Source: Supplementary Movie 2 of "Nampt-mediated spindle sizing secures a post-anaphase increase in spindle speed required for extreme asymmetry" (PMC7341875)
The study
The authors use a morpholino to deplete Nampt, an enzyme that makes NAD, in mouse oocytes. They film living oocytes through the first meiotic division and test what Nampt does for the spindle and for division.

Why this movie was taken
It is the control in the comparison of spindle behaviour with and without Nampt. A single oocyte from a 3 to 4-week-old B6CBAF1 female was injected with a control morpholino (mock-depleted) and released from the drug IBMX, which holds oocytes before meiotic maturation. Green is SiR-tubulin, a live dye for microtubules that labels the spindle; grey is brightfield. No chromosome colour is listed for this movie. One panel: green is a maximum projection of a confocal stack (50 µm deep, 3.5 µm steps) over a single brightfield plane. Stacks were taken every 5 min. The printed clock is hours:minutes from germinal vesicle breakdown (GVBD, entry into meiosis I) and runs from 00:00 to 07:20. No scale bar is visible in the frames supplied.

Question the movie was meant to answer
When does a spindle become visible, and what are its shape and position in the oocyte over time?

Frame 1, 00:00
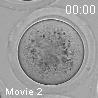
This is a fully grown mouse oocyte entering meiosis I, a large cell inside its glycoprotein coat, the zona pellucida. IBMX keeps cAMP high and so holds Cdk1 low; after washout, Cdk1 rises and the nuclear envelope (germinal vesicle) breaks down. Mouse oocytes lack centrioles, so in other work microtubules grow from many acentriolar organizing centres and around the chromosomes, then sort into a bipolar spindle. Actin normally moves that spindle to the cortex, so that division sheds a tiny polar body and the egg keeps most of its cytoplasm. Nampt supplies NAD for metabolism and NAD-dependent enzymes; this mock-depleted oocyte keeps its Nampt and sets the normal timing, shape and position of the spindle.

The oocyte is now at GVBD, the clock's zero, and has not yet built a detectable spindle: no SiR-tubulin signal stands out, although sparse microtubules could fall below the display threshold. No crisp nuclear outline or nucleolus is visible, which fits envelope breakdown, though a single brightfield plane could miss them. Organelles and vesicles crowd the interior as granules around a smoother central region, probably where the nucleus lay, and leave a clearer rim beneath the membrane. The cell is still round, with no polar body visible.

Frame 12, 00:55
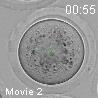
The oocyte has begun gathering microtubules into a mass near its centre, the likely start of its spindle, but the mass is still at the edge of detection. SiR-tubulin, which brightens when bound to polymerised tubulin, gives a first faint hint at 00:35 and 00:40, about a fifth of a radius off centre, and a small central patch at 00:45. The patch drops out completely at 00:50 and returns at 00:55. With so little polymer, that gap is more likely a display or compression threshold than real disassembly. The patch lies within the smoother zone where the nucleus probably was, as expected if microtubules grow around the released chromosomes. In other mouse oocytes, many acentriolar organizing centres break up further after the envelope opens and are then sorted to two poles (PMC4501430); how much chromosome-generated Ran-GTP adds in meiosis I is debated. None of these is labelled here. The lag after GVBD probably reflects the time needed to build enough polymer to detect, so nucleation may have begun earlier.

Video compression makes the weak signal blocky, so neither bipolarity nor any early shift in position can be judged. Organelles keep shuffling around the smooth centre, while the cell stays round with no polar body. The assembly remains far from the cortex, so it starts centrally and must still move for an asymmetric division.

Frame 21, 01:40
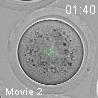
The oocyte is adding microtubules to its central assembly faster than it loses them, building the ball that normally precedes a bipolar spindle. SiR-tubulin signal stays weak until about 01:10, roughly doubles at 01:15, dips at 01:20, and from 01:25 holds the higher level while spreading over a larger central area by 01:40. Since the dye also accumulates and binds over time, some brightening could be better labelling, but the enlarged area supports real polymer growth.

Brighter spots now stand out within the mass. They could be microtubule bundles or small asters around acentriolar organizing centres, although compression could also break up the signal. The mass looks wider at 01:15, slightly taller at 01:30 and wider again at 01:40, so no lasting axis or pair of poles has emerged. In other mouse oocytes, kinesin-5 slides antiparallel microtubules apart to make the ball bipolar, a slow step without centrosomes to preset two poles.

The assembly remains near the cell centre with no sustained move toward the cortex, so growth is preceding relocation here.

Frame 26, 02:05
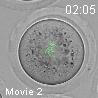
The oocyte is gathering its microtubules into a denser assembly, and that assembly may be starting to take on a long axis. The SiR-tubulin signal was broad and diffuse at 01:40. It is narrower in the following frames and, after dimming at 01:50, forms a brighter, slightly tilted oblong by 02:05. The dip at 01:50 is probably compression or detection flicker rather than disassembly, since the mass is back five minutes later.

From 01:45 the longer dimension stays roughly the same way round, unlike the earlier switching, which hints at the ball-to-bipolar transition. Blocky compression can also square off the edges, and no two focused poles are visible, so bipolarity remains unproven. Bundling by crosslinkers and motors probably compacts the mass while kinesin-5 pushes antiparallel microtubules apart, though neither is labelled here.

The assembly stays near the cell centre, with any offset no larger than its frame-to-frame wobble. The cell remains round, so organization is still preceding migration.

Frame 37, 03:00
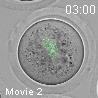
The oocyte is now drawing its microtubules out into an elongated spindle, the strongest sign yet that the ball is becoming bipolar. SiR-tubulin spans roughly a quarter of the cell's diameter at 02:05 and about a third by 03:00, and it is also brighter. Extension is uneven: the mass lengthens by 02:30, becomes squat and nearly axis-less by 02:45, then takes a longer, oblique form from 02:50 that holds to 03:00. The 02:45 shortening could be a spindle turning through a view nearly end-on, which the projection would foreshorten, a re-sorting of poles, or compression.

The oblique axis leans the opposite way from the tilt at 02:05, so that earlier orientation was not settled; the spindle probably turned or re-sorted. Outward sliding by kinesin-5, with continued polymer growth, probably drives elongation. Focused poles remain unresolved, and the stepped edge is a compression block.

The lengthening also leaves the spindle slightly eccentric: its midpoint sits about a seventh of a radius off centre from 02:50 to 03:00, with one end reaching farther out than the other. Both ends are still far from the membrane and the cell remains round, so this is an offset within the central region rather than migration to the cortex.

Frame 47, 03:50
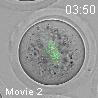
The oocyte is now holding its spindle near one axis, consolidating it, and sliding it along that axis. SiR-tubulin keeps the same oblique lean, within about 20 degrees, from 03:00 to 03:50, unlike the earlier turning, and still spans roughly a third of the cell's diameter. The mass looks looser around 03:25 and is broadest at 03:30, then becomes a denser, straighter-sided rod by 03:40 and 03:50, with hints of streaks along its length at 03:40. This fits microtubules bundling in parallel along a bipolar axis, probably as crosslinkers and motors balance outward sliding against pole focusing. The ends stay blunt, as acentriolar mouse spindles often are, but compression also hides pole structure. Chromosomes are unlabelled, so alignment cannot be judged.

The spindle's midpoint stays about a seventh of a radius off centre until 03:20. It then moves steadily along the spindle's long axis, at roughly a quarter of a radius per hour, and by 03:50 lies at the cell centre. That is directed movement of the spindle, larger than its frame-to-frame wobble, even though so far it has only brought it back to the middle. Actin-based transport or an imbalance of pushing forces could drive it; neither is labelled. The cell remains round without a polar body.

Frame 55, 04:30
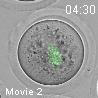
The oocyte is moving its spindle off centre. Between 03:50 and 04:30 the SiR-tubulin mass shifts by roughly an eighth of the cell's radius relative to the cell outline, fairly steadily from about 04:00. The movement has the same direction and much the same speed as the one that brought the spindle back to the centre after 03:20, so the spindle is crossing the middle in one continuous run rather than starting afresh. It runs roughly along the spindle's long axis, with one end leading. In other mouse oocytes, Spire and formin-2 build the actin network through which the spindle moves (PMC3128265); actin is unlabelled here, so that cause is a guess.

The microtubules look denser toward the leading end, with a fainter tail trailing behind. The trailing half could hold less polymer, but tilt out of the plane or compression could also dim it. The axis keeps its lean until about 04:25, then looks more upright at 04:30, a turn that needs later frames to confirm.

A wide gap, close to half a radius, still separates the spindle from the membrane, and the round cell shows no cortical bulge or polar body.

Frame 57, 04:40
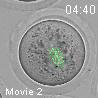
The oocyte is still carrying its spindle slowly off centre. The whole cell drifts slightly in its surroundings by 04:35 and the spindle moves with it; measured against the cell outline, its midpoint goes from about a sixth to a fifth of the radius. That gain is within the wobble of single frames, but it is what the steady pace since 03:20 would give in ten minutes, so the movement probably has not paused.

The upright axis at 04:30 was not a lasting turn: the oblique lean is back at 04:35 and 04:40. The faint tail on the spindle's trailing side has mostly dropped out, while weak signal extends from the leading end, so the fainter ends shift the same way as the core. Microtubules could be compacting at the trailing pole, but the straight cut-off there matches compression blocks, so real shortening is unproven.

The membrane stays round and well separated from the spindle, with no polar body.

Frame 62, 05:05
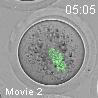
The oocyte is extending its spindle toward the cortex, so the off-centre shift is now clear migration. Between 04:40 and 05:05 the leading end advances, while the trailing end stays nearly in place. The SiR-tubulin mass therefore lengthens from about a third to over two-fifths of the cell's diameter and becomes a slimmer rod. Its midpoint now lies nearly a third of the radius from the cell centre and has kept to the earlier pace of about a quarter of a radius per hour.

With the trailing end still, elongation explains much of this advance, perhaps through microtubule sliding and growth. Actin-myosin pulling on the leading pole could add to it, though neither process is labelled. Compression still cuts the trailing edge straight and could hide movement there.

By 05:05 the densest microtubules lie in the leading half. Faint signal reaching ahead at 04:50 and 04:55 does not persist, so it is not evidence of astral contact with the cortex. The leading end remains about a third of a radius from the membrane, with no bulge or polar body. A continuous rod without a central gap gives no sign of anaphase.

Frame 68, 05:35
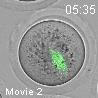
The oocyte has paused in carrying its spindle outward, while the spindle briefly looks more tapered and bipolar. The body's midpoint stays about a third of the radius from the cell centre from 05:05 to 05:35, with no change beyond its wobble, so the steady advance of the previous hours has stalled. The driving force may have run down, or the spindle may be moving toward or away from the viewer, which the projection hides.

The SiR-tubulin mass still looks broad and foreshortened at 05:15. Its ends narrow at 05:20 and 05:25, blunt at 05:30, and by 05:35 it has a thin trailing tip and a pointed leading side. This is the clearest bipolar shape so far, but it comes and goes between frames. Minus-end motors such as dynein and HSET, with pole proteins such as NuMA, probably gather microtubule ends, though none is labelled and compression can alter the tips.

The densest microtubules no longer favour the leading half but fill the body between the tapering ends, so that earlier imbalance was not lasting. Faint microtubule signal reaches ahead of the dense body, but cortical contact is not evident. The body stays continuous and the membrane round, with no sign of anaphase or a polar body.

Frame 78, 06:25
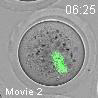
The oocyte is now carrying its spindle bodily toward the cortex. After holding still to 05:50, the SiR-tubulin mass moves as a unit by 06:10: both ends shift the same way, and its midpoint goes from about three-tenths to just over two-fifths of the radius off centre, then holds near two-fifths to 06:25. Because the trailing end follows, this is transport rather than the one-ended extension around 05:00, and at roughly four-tenths of a radius per hour it is the fastest stretch so far. Actin and myosin could be pulling the leading pole or pushing from behind; neither is labelled.

The spindle briefly looks thicker at its leading end at 06:00 and 06:10, then becomes a more even rod. The thin trailing tip is missing at 05:50, shows again at 05:55 and is gone from 06:00, with both ends blunt, so the taper at 05:35 was not a lasting refinement of the poles.

Roughly a fifth to a quarter of a radius still separates the leading end from the membrane. The rod is slightly waisted at 06:25 but unbroken, and the cell stays round, so neither anaphase nor polar body extrusion is evident.

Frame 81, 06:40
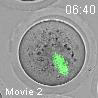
The oocyte is edging its spindle a little closer to the cortex, still as one unit. Both ends of the SiR-tubulin mass shift toward the nearest membrane by 06:35, then roughly hold at 06:40. The midpoint gains only about a twentieth of the cell's radius, little more than earlier wobble, but the direction continues the previous transport. About a fifth of a radius still separates the leading end from the membrane. An actin-myosin drive remains the likely cause, though unlabelled.

The slight waist at 06:25 has gone: the microtubules form a fuller barrel by 06:40, widest in the middle and narrower at the leading end. That waist was therefore not an early midzone, and the unbroken signal gives no evidence of anaphase. Dark organelles form an arc around the spindle's trailing end and one flank, leaving a smoother zone beside it, probably because the spindle and its surroundings exclude larger vesicles. The membrane remains round, without a polar body.

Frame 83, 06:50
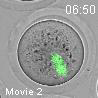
The oocyte is holding its spindle close to the cortex, with at most a slight further advance. The whole cell drifts between 06:40 and 06:50 and the spindle goes with it. Measured against the cell outline, the spindle's midpoint gains almost nothing, and its leading end remains a little under a fifth of a radius from the membrane. This could be a pause in transport, or movement too slow to detect in ten minutes.

The SiR-tubulin mass narrows from the fuller barrel at 06:40 into a slimmer rod by 06:45 and stays slim at 06:50, so the barrel was not a lasting form. Microtubules may be bundling more tightly, but one flank is cut in a compression-like step where faint signal lingers at 06:45, so real loss of polymer there is unproven.

The microtubules still form one continuous spindle, without a clear midzone or separated halves. With the membrane also round, the oocyte shows no sign of anaphase or polar body extrusion.

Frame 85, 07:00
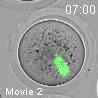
The oocyte is bringing the rear of its spindle up toward a front that advances only slightly, so the spindle becomes a little more compact. Measured against the cell outline, the trailing end of the SiR-tubulin mass hardly moves by 06:55 and then steps forward by 07:00, while the leading end gains at most a twentieth of a radius and stays roughly a seventh of a radius from the cortex. The midpoint therefore reaches about half a radius off centre, while the spindle shortens by less than a tenth and looks plumper.

Microtubules could be shortening at the trailing pole, or motors could be drawing that pole inward; tilt toward the viewer or loss of faint tail signal would look similar, and the change rests on a single frame. The slim rod seen at 06:50 was thus another passing shape.

A notch divides one flank, but it coincides with the earlier compression step and the microtubules remain continuous across it, so it is not evidence of a midzone. The round membrane shows no polar body.

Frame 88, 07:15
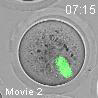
The oocyte has resumed carrying its spindle bodily toward the cortex. Measured against the cell outline, both ends of the SiR-tubulin mass move outward between 07:00 and 07:15, while its length hardly changes. The midpoint passes half a radius off centre, and the gap between leading end and membrane roughly halves, to less than a tenth of a radius. The near-stationary front around 06:50 was therefore a pause, not the end of migration.

In other mouse oocytes, formin-2-dependent movement gives way near the cortex to Arp2/3-driven cytoplasmic streaming that pushes the spindle outward (PMC6959240). Either could act here; actin is unlabelled, and no coherent organelle flow is evident. Projection also means the true gap could differ.

The microtubules now form a smooth, unbroken rod. The flank notch has gone, supporting its reading as an artefact rather than a midzone. The membrane beside the leading pole stays round, so the spindle is nearing its eccentric position without visible polar body extrusion. The first parting of chromosomes would not show here, because they are unlabelled and at anaphase onset the membrane of such oocytes is still smooth, so the very start of anaphase cannot be excluded.

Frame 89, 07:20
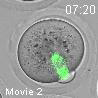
The oocyte is in anaphase I and is raising its first polar body. A smooth, organelle-poor bulge, a little over a quarter of the cell's diameter wide, rises where the spindle approached the cortex. The membrane on either side is drawn in by up to a fifth of the radius, leaving sharp creases at its base. SiR-tubulin now forms two dense masses joined by a waist about half as bright, probably the early midzone, where motors slide antiparallel microtubules apart. The spindle lengthens by about a fifth, almost all at its inner end, which backs toward the cell centre by about a seventh of a radius. The leading end barely moves, so the bulge envelops it while the flanking membrane retracts.

The bulge was absent five minutes earlier. In another study of mouse oocytes, protrusion always began after anaphase onset, during spindle lengthening (PMC6168559), so chromosomes probably started to part near 07:15, unseen because unlabelled. Underneath, APC/C probably has triggered loss of cyclin B and securin, freeing separase. That study found that falling Cdk1 activity starts formin-built actin that pushes the spindle into the cortex, and marked furrowing came later; the creases here may therefore be the edges of the protrusion as much as a contractile ring.

The movie ends before the polar body is cut off. In this control, a centrally built spindle migrated before anaphase, setting up an unequal division.

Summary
The oocyte builds a spindle without centrioles, moves it to the cortex and divides unequally, so the egg keeps most of its cytoplasm. At GVBD (00:00) no microtubule mass was detectable. SiR-tubulin gave a faint hint at 00:35, a small central patch at 00:45 that dropped out at 00:50, and signal in every frame from 00:55, with a larger, brighter mass by 01:40. The mass compacted around 02:05, elongated by 03:00 and held an oblique axis afterwards, consistent with a ball of microtubules becoming bipolar. From about 03:20 the spindle moved steadily along its axis, passing the cell centre near 03:50 and continuing outward to 05:05, first as a whole and then mainly by its leading end. It stalled until 05:50, moved bodily by 06:10, made little progress except a small step at 06:35, and advanced again between 06:55 and 07:15. At 07:20 the spindle had lengthened into two dense masses with a dimmer waist, and its leading end was enclosed by a forming polar body. These times fit another study of mouse oocytes: bipolar by 3–4 h, migration at 4–7 h and anaphase at 7–9 h (PMC6168559). Actin, motors and Cdk1/APC/C control are known from other work; none is labelled here. Chromosome separation is inferred, and the movie ends before abscission.

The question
The movie answers this clearly for timing and position, and partly for shape. A microtubule mass is first detectable at 00:35 to 00:45 and lasting from 00:55; an elongated spindle is convincing by 03:00, with a first hint at 02:05. The spindle forms near the cell centre. Its midpoint is about a seventh of a radius to the far side of centre at 03:00, at the centre by 03:50, nearly a third of a radius toward the exit site at 05:05, about two-fifths by 06:10 to 06:25, and beyond half by 07:15, when its leading end is less than a tenth of a radius from the membrane. It is a rod about a third to two-fifths of the cell's diameter long, barrel-like at 06:40 and anaphase-like at 07:20. Compression and projection obscure the poles, the exact onset of bipolarity and true depth. One control oocyte cannot show variability or Nampt's effect.

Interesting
1. The spindle left by the farther side. At 03:00 to 03:20 it sat slightly off centre, yet it travelled across the centre and divided on the opposite side, along the oblique lean it already had by 02:50. Other work describes movement to the nearest cortex (PMC8448345); here the axis, rather than the early offset, matches the exit site. Confidence is moderate for the match, low for cause, since depth is hidden by projection. Rotating early spindles with a micromanipulator and tracking the exit site in three dimensions would test this.

2. Migration comes in phases: about a quarter of a radius per hour from 03:20 to 05:05, a stall to 05:50, a faster run to 06:10, little movement, then a final approach. In one model, formin-2-based pushing can move the spindle only about half its own length, leaving Arp2/3 to finish (PMC6959240). Here the later slow stretch begins about two-fifths of a radius out, close to half the spindle's length, but the earlier stall is not explained by that limit. Confidence is moderate for the phases, low for mechanism. Three-dimensional pole tracking with labelled actin, plus timed formin or Arp2/3 inhibition, would separate them.

3. Larger granules border the trailing side of the spindle at 06:40 and remain in the oocyte at 07:20, while the bulge looks organelle-poor. The oocyte may retain organelles by exclusion around the spindle and cortex; in other oocytes, mitochondria thin out at the spindle's leading end and could even help push it (PMC6959240). Confidence is moderate for the pattern in this one brightfield plane, low for active retention. Live mitochondrial and vesicle labels imaged throughout the volume would test it.

